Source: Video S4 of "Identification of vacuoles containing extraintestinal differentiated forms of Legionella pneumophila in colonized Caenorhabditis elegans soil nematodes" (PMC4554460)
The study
The authors feed C. elegans on live L. pneumophila, a bacterium that normally grows inside freshwater protozoa. An earlier study had found the bacteria in the worm's intestinal lumen only. Here they use live imaging and electron microscopy to examine where the bacteria are in the worm and what form they take.

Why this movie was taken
Material sometimes comes out of the vulva of these worms, including while they are mounted for imaging, and the authors examined it. The worm is wild type (N2), fed L. pneumophila strain Lp02 for 4 days, then anaesthetised with levamisole on an agarose pad under a coverslip. It is a single-panel differential interference contrast (DIC) movie in grey, with no fluorescent marker. The worm's body is at upper right and the extruded material lies beside it. The white arrow was added by the authors. Scale bar 2 µm. The frame interval and total duration are not given, and no clock is printed.

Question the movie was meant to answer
What does the material extruded from the vulva contain, and how does it look and behave over time?

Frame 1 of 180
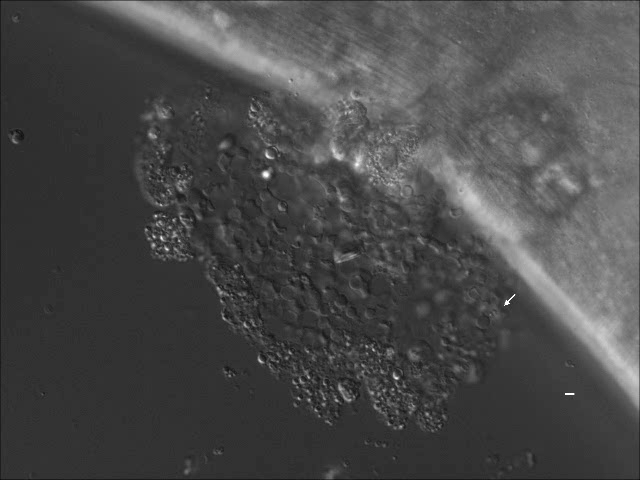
The vulva is the worm's egg-laying opening, connecting the uterus to the outside. Its muscles normally open it to release eggs, while the cuticle and body-wall muscles keep the body under pressure. Levamisole activates acetylcholine receptors on body-wall and vulval muscles, so contraction, perhaps with coverslip pressure, could squeeze contents out through the opening. Ingested *Legionella* would normally enter the gut, which is separate from the uterus; bacteria in this material could therefore mean spread beyond the lumen, or a breached gut if the body wall or intestine has ruptured.

Here the worm has already lost a mass roughly 70–80 µm across, still lying against the body where a granular plug interrupts the cuticle's edge, probably at the vulva. Its composition is mixed: packed refractile granules of about a micrometre, plausibly yolk or lipid from embryos, oocytes or intestine, line much of the outer margin, while the interior holds smooth round bodies, mostly 2–4 µm, and one needle-like, possibly crystalline inclusion. The round bodies could be vesicles, host cell remnants or rounded bacterial forms; DIC alone cannot separate these. The arrow marks round bodies at the edge near the worm. Whether anything moves independently, as live bacteria might, needs later frames.

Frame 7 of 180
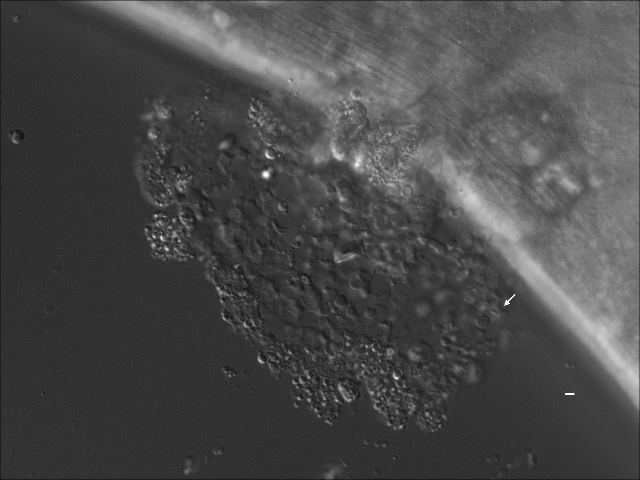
The worm is not visibly pushing out more material over this interval. The mass keeps its outline, and the granular plug at the opening neither advances nor retracts. Expulsion has therefore probably paused, perhaps because internal pressure has dropped or the plug is resisting flow, although an interval of unknown length could simply be too brief to show slow leakage.

The packed granules and most of the round bodies keep their neighbours, so the contents are behaving as a cohesive mass, perhaps held together by yolk, cell debris or membrane. The exception is at the arrow, where two small granules beside a smooth round body about 3 µm across have shifted by roughly 0.7–0.9 µm while that body stayed put. They must sit in something more fluid than their surroundings; thermal motion could move them, and so could live bacteria. No rod-shaped cells can be seen swimming out into the surrounding fluid. That does not exclude *Legionella*: the bacteria could be non-motile, enclosed in vesicles or confined by the packing.

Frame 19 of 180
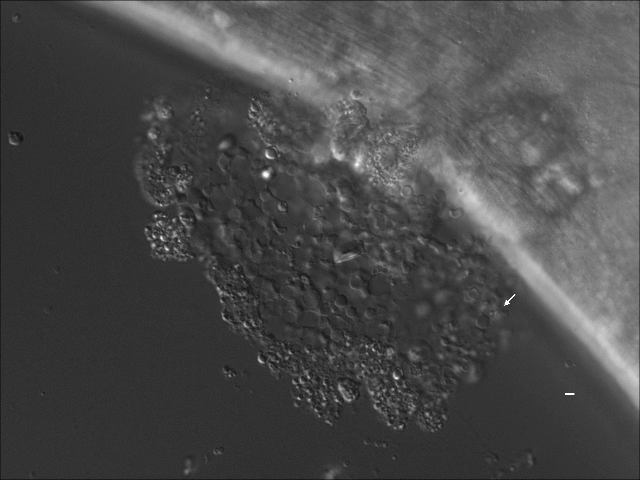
The extruded mass is stable as a whole, but its soft contents are not completely at rest. Near the opening, a small bright wedge, about a micrometre wide, at a junction between large smooth bodies is suddenly gone, and a boundary between its neighbours is redrawn. A small vesicle or fluid pocket may have collapsed or merged there, or slipped out of the focal plane; DIC cannot separate these. The paralysed worm adds nothing visible: the plug, the granule clumps and the needle-like inclusion keep their places. Loose particles in the surrounding fluid move back and forth slightly, probably by Brownian motion.

Many interior bodies have thin, smooth edges and little internal contrast, and some flatten against their neighbours. That suggests soft, fluid-filled vesicles more than solid granules, but spheroplast-like bacteria that have lost wall rigidity could look similar. The two granules at the arrow keep changing their arrangement by up to about a micrometre without travelling away, and no swimming rods appear. Their motion cannot tell us whether any bacteria here are alive.

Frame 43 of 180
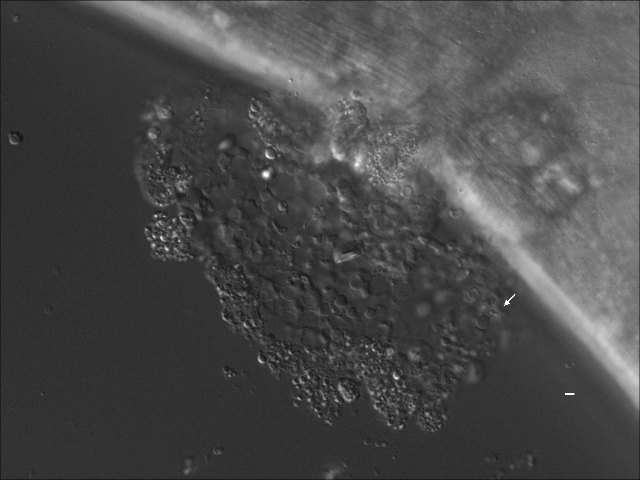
The worm and most of the extruded mass remain in the same mechanical state, with no renewed expulsion. The fine striations in the body wall next to the opening, probably muscle filaments or cuticle, neither shift nor shorten. The granular plug stays seated, so no visible contraction is driving flow. This fits sustained levamisole paralysis, with internal pressure either spent or held back by the plug.

The smooth round bodies keep their sizes and contacts in this interval, and none visibly bursts, fuses or divides. That argues against general osmotic lysis of the mass, although it does not tell vesicles from wall-weakened bacteria. The needle-like inclusion is stationary, so it is held by its surroundings. The two granules at the arrow are not: they move apart to about 1.3 µm and close again to about 1 µm, in steps of up to 0.7 µm. Back-and-forth motion of this size fits Brownian motion in a loosely held part of the mass, and gives no evidence of swimming or other directed bacterial movement.

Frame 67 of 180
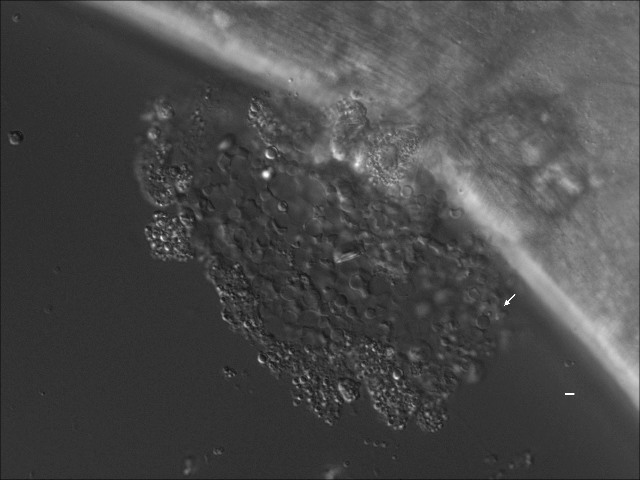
The extruded mass is mechanically uneven: most of it is locked in place, but the two small granules at the arrow are free to move. They stay about a micrometre apart for most of the interval, then part to roughly 2 µm as one of them moves down the flank of the smooth round body, which itself stays put. Each step is a micrometre or less. The granules are probably loosely tethered or confined in a small fluid pocket and driven by Brownian motion. Live bacteria wriggling in a tight space could look similar, and DIC cannot identify the granules as *Legionella*.

A second event shows that not every small body is durable. In the granular margin far from the worm, a round body about 2 µm across, steady until now, vanishes at once while the granules around it stay sharp and in place. It probably burst or collapsed, although a slip out of focus is possible. This is one body, not general lysis, and the plug and other clumps hold.

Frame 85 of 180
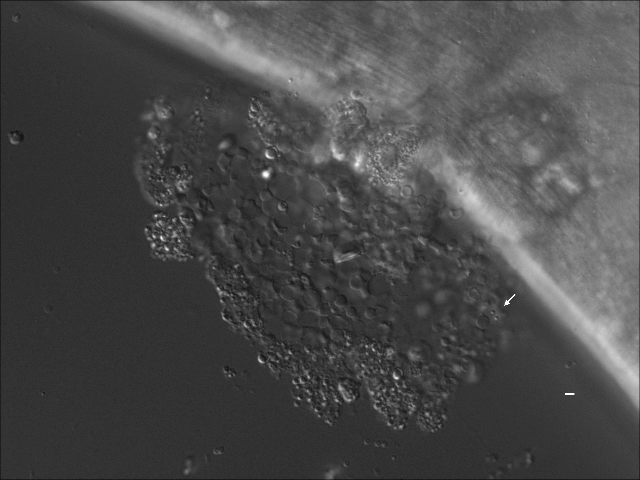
The two small granules at the arrow stay mobile but do not disperse, which strengthens the case for a confined or tethered group. Each under a micrometre across, they now lie one above the other along the flank of the smooth round body, first about 2 µm apart, then 1.2 µm, then 1.5 µm, and both sharpen as they come into the focal plane. They move in depth as well as sideways, yet never leave that neighbourhood.

One explanation is a fluid-filled vacuole with a membrane too faint to resolve, in which thermal motion jostles the granules. A watery gap between bodies, or adhesive debris, would confine them similarly. Bacteria of condensed, rounded form would fit the size, but so would lipid or yolk droplets. With no sustained directed runs, flagellar swimming is not needed.

About 10 µm deeper in the mass, a short bright rod-like profile and the small bodies beside it abruptly change shape, and two of those bodies fade for good. A vesicle may have collapsed or a small cluster slipped there; the profile is too small to call a bacterium. The worm expels nothing further.

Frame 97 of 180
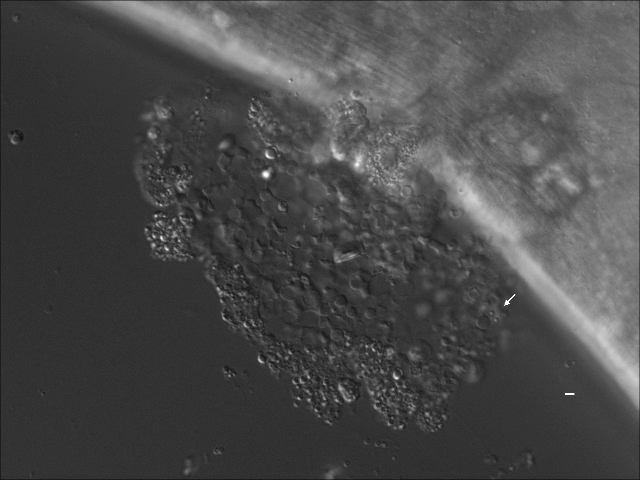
The small granules at the arrow are still jostling within the same confined spot. They remain well apart, about 1.5–1.75 µm, and shift together by roughly half a micrometre and back beside a smooth round body that stays put, so the group neither spreads out nor settles into a fixed clump. Moving as a pair could mean that both feel the same small flow or sit in the same loose material, although independent steps could coincide by chance.

A free particle of about a micrometre in water would typically diffuse a few micrometres within several seconds. If this interval lasts that long, return to the same small area favours a boundary, perhaps a vesicle membrane or the walls of a fluid gap, or a loose tether. The unknown frame timing keeps this provisional. Thermal motion remains sufficient, and it says nothing about whether the granules are living *Legionella*.

The plug itself is steady, but the soft bodies just outside it are creeping by about a tenth of a micrometre. With no forward movement of the plug, this looks like slow settling of the packed contents more than renewed expulsion.

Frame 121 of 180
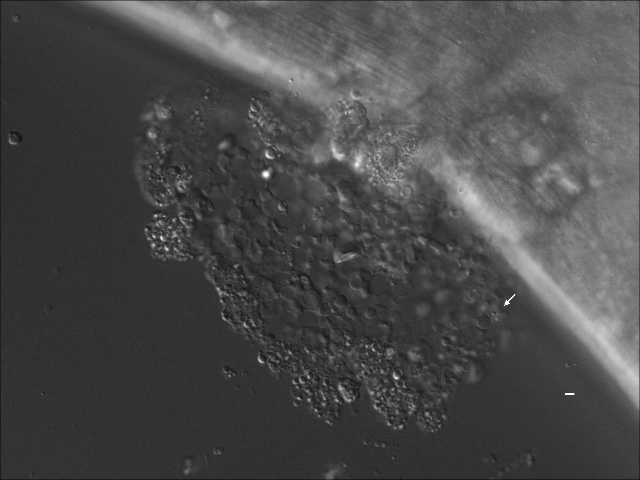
The worm's expelled contents rearrange abruptly just outside the plug: a small hook-shaped profile, about 2 µm long, disappears, and the edge of a smooth round body beside it, about 3 µm across, becomes easier to see. The hook may have been a collapsed vesicle or membrane fold that merged with a neighbour or gave way; it could also have slipped out of focus as that neighbour moved into view. The plug does not move, so local relaxation of soft bodies explains this better than new outflow.

The small granules at the arrow also keep moving, about 1.3–1.75 µm apart beside their smooth round neighbour. The outer clumps of refractile granules shed nothing visible and behave like glued yolk, lipid or debris, or possibly immobile bacteria held in a matrix.

The loose bodies outside the mass give a useful comparison. The largest, about 3 µm across, shifts by only a fraction of a micrometre, and smaller specks barely move. They may be resting on the agarose or glass, or the interval may be short. Staying put therefore does not by itself require a boundary around the arrow granules; a vacuole is plausible, but unproven.

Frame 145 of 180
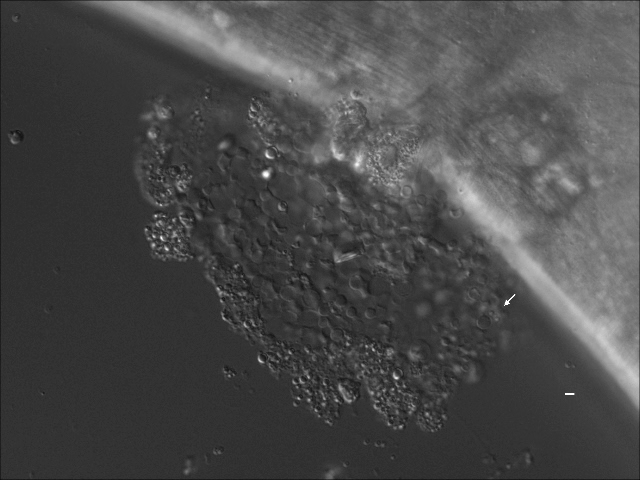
The worm's expelled contents stay mechanically stable in this interval, and the clearest rearrangement is again that of the small granules at the arrow. They close to about 1.2 µm, open to about 1.8 µm, and alternate between two sharp profiles and a looser, blurred group in which a third faint point may appear, beside the same smooth round body. Repeated regrouping without net travel fits thermal jostling of tethered or enclosed particles; it also argues against them having stuck together permanently.

A ring-edged body nearby, about 3 µm across, has a bright curved profile across it, unlike the smooth, empty-looking bodies around it. Its outline and inner pattern persist, so it shows no sign of particles moving inside. By contrast, in another of these authors' worms, a vacuole in the gonad has a visible rim, about 4 µm across, and contents that rearrange within it. No such rim is resolved around the arrow granules, so enclosure remains a guess, and they could be *Legionella* or host storage granules.

The plug stays seated, and no body visibly bursts or releases contents here.

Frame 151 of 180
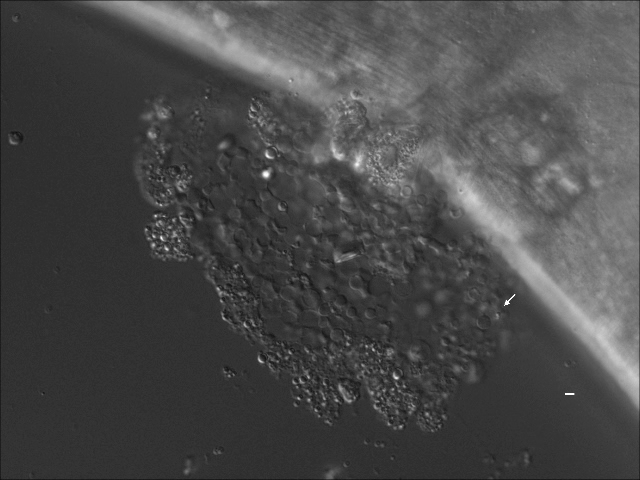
The granules at the arrow have come together. The upper one has left the place beside the round body where it had stayed through many rearrangements, and two or three profiles spread over about 1.8 µm are now one bright, elongated spot, about 1.2 by 0.6 µm, on the same flank. They have probably drawn together or stacked in depth. Earlier close pairs came apart again, so this need not be lasting adhesion, and fusion cannot be inferred.

Their shape is only a weak clue. The separate granules have looked roundish throughout, which suits host yolk or lipid droplets, or rounded bacterial forms. But stationary-phase *L. pneumophila* grown in culture can be as short as about 1.4 µm and only about 0.3 µm wide (PMC9269393), so a rod seen on end would look like one of these granules, and the elongated spot is itself close to that length. DIC cannot tell a short rod from two touching granules.

The round neighbour and the rest of the mass stay put, and the worm visibly expels nothing more, so local thermal motion still explains the change better than flow.

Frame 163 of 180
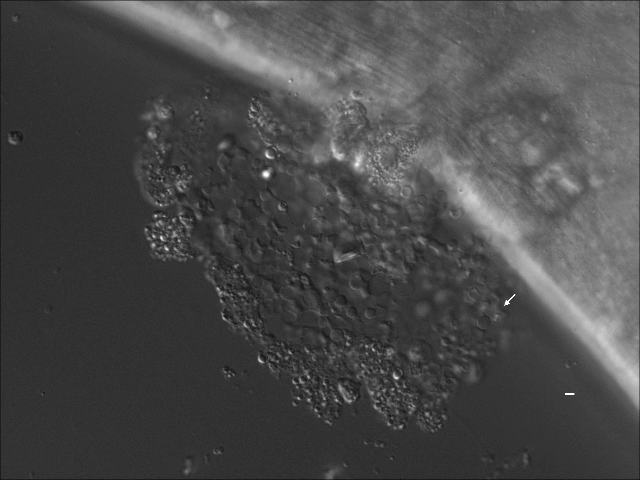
The granules at the arrow have loosened again: the compact bright spot persists briefly, then gives way to a fainter group of two points about a micrometre apart on the same flank of the round body, which brightens again at the end. Their closeness was therefore probably a passing encounter or overlap in depth, not fusion or lasting adhesion. The dimming is best read as granules tilting or leaving focus, since the round neighbour keeps its sharp outline and nothing is seen escaping. Because they separate again, the elongated profile is better explained by two granules than by one rod, though granules this small and blurred could still hide a short rod.

No enclosing membrane is resolved, so a loose tether remains as possible as a vacuole. The plug stays put. Elsewhere, one small bright feature at the inner edge of the granular margin fades abruptly, while the packed bodies around it hold. Thermal jostling remains the simplest explanation at the arrow, without showing whether these are living *Legionella*.

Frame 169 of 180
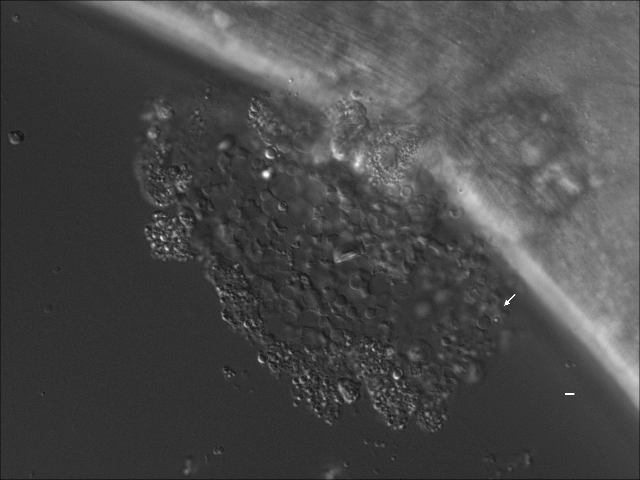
The granules at the arrow come back into focus as one small bright profile beside the same round body, after the fainter, looser group at the start of the interval. This reversal supports the reading that the earlier dimming was tilt or loss of focus, not loss of material. Thermal jostling still suffices to explain it, and no run, division or escape is visible.

The rest of the worm's expelled material holds still, and that steadiness makes one feature of the plug worth noting: its refractile granules persistently surround a smooth, granule-poor centre about 4 µm across. This could be a nucleus or nucleolus within yolk- or lipid-rich host cytoplasm, such as a damaged intestinal, germline or embryonic cell, although a vacuole would look similar. If so, host tissue, and not just loose uterine fluid, is lodged at the opening. DIC cannot confirm this or say whether *Legionella* is inside.

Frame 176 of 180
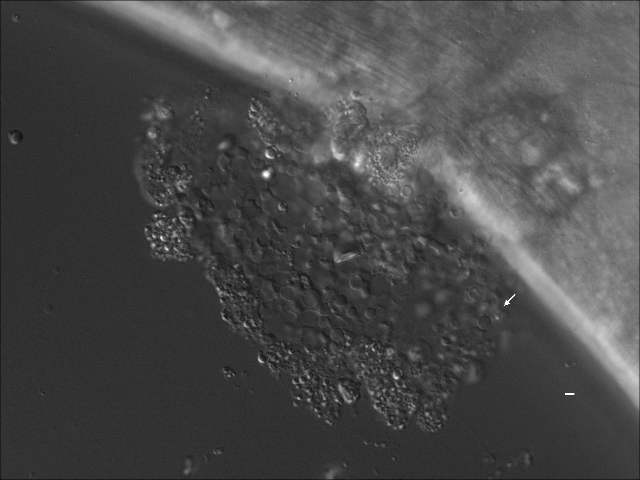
The granules at the arrow are still being jostled without going anywhere. The small bright profile holds its place beside the round body at first, then dims slightly and lengthens to about 0.9 µm, displaced by roughly half a micrometre along the same flank. A step this small, with no sustained direction, is well within thermal motion for loosely tethered or enclosed particles. Lengthening could also suggest a growing or dividing cell, but the same granules have merged and separated repeatedly, so overlap and tilt explain it better.

The round body keeps its size and outline and has shifted by only about a tenth of a micrometre since the granules regrouped, so they probably lie against it, not inside it. The largest loose particle outside the mass moves by a similarly small amount, which leaves confinement unproven.

The worm expels nothing more, and the plug is still seated. The material is cohesive, but the earlier losses of small bodies at scattered places show that it is not inert: its soft parts yield one at a time. Nothing here settles whether the mobile granules are *Legionella* or host storage droplets.

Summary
The vulva connects the worm's uterus to the outside, and body pressure, perhaps raised by levamisole contraction and the coverslip, can force contents through it. By frame 1 the worm had already lost a mass about 70–80 µm across, so the expulsion itself was not filmed. A granular plug stayed seated, probably at the vulva, and no renewed expulsion was visible through frame 176.

The mass behaved as a cohesive mixture: clumps of micrometre-sized refractile granules around much of the margin, smooth round bodies mostly 2–4 µm across inside, and a needle-like inclusion. Most bodies kept their sizes and contacts, but a few small ones vanished or changed shape abruptly while their neighbours stayed in place (frames 19, 55, 73 and 109).

At the arrow, two small granules, perhaps with a third, moved throughout beside a round body about 3 µm across. They stayed about a micrometre apart at first, lay up to 2 µm apart from frame 67, drew together at frame 151, loosened again and ended as one profile (frames 169 and 176). They never left an area of roughly 2–3 µm. Thermal jostling of tethered or enclosed particles explains this. The movie shows a new image only every six frames and has no clock, so speeds and durations are unknown.

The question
The movie answers partly. It shows that the extruded material contains densely packed round bodies and refractile granules (frames 1, 43 and 176), that most of it is stable, and that small granules at the arrow stay mobile within a small area (compare frames 1, 67, 97 and 151). This motion fits particles inside a vacuole, but no enclosing membrane is resolved.

It does not show what the contents are. The authors, in the caption of their amoeba movie, describe the contents of vacuoles in this movie as coccoid, motile bacteria. In DIC alone, the round bodies could be host vesicles or wall-weakened *Legionella*, and the granules could be bacteria, yolk or lipid. No swimming, division or clear rods appear, and jostling does not prove life. Nor does the movie establish which tissue the material came from: uninfected worms that have run out of sperm also vent lipid-bearing yolk, sometimes with unfertilised oocytes, through the vulva (PMC8492707).

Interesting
1. Small granules at the arrow move by about half a micrometre between images, while similar-sized granules in the marginal clumps stay fixed. Local fluidity, perhaps inside a vacuole, could explain this. I am confident of the difference but not its cause. Timed particle tracking, a membrane dye and *Legionella*-specific labelling, with live and killed bacteria compared, would test it.

2. A few small bodies disappear from one image to the next and do not return, including one about 2 µm across in the granular margin (frame 55) and a hook-shaped profile outside the plug (frame 109). Bursting or merging of soft vesicles would explain this; a slip out of focus is the main alternative. I am confident of the losses but not of the mechanism. Faster imaging through depth, with a membrane dye and a range of outside osmolarities, would separate these.

3. The plug's granules surround a smooth centre about 4 µm across, possibly a nucleus or nucleolus in damaged host tissue. If so, the extrusion includes cells as well as uterine fluid. My confidence is low, since a vacuole looks similar. DNA staining and worms with germline or intestinal nuclear markers would show its origin, and uninfected worms extruded in the same way would show which bodies depend on infection.

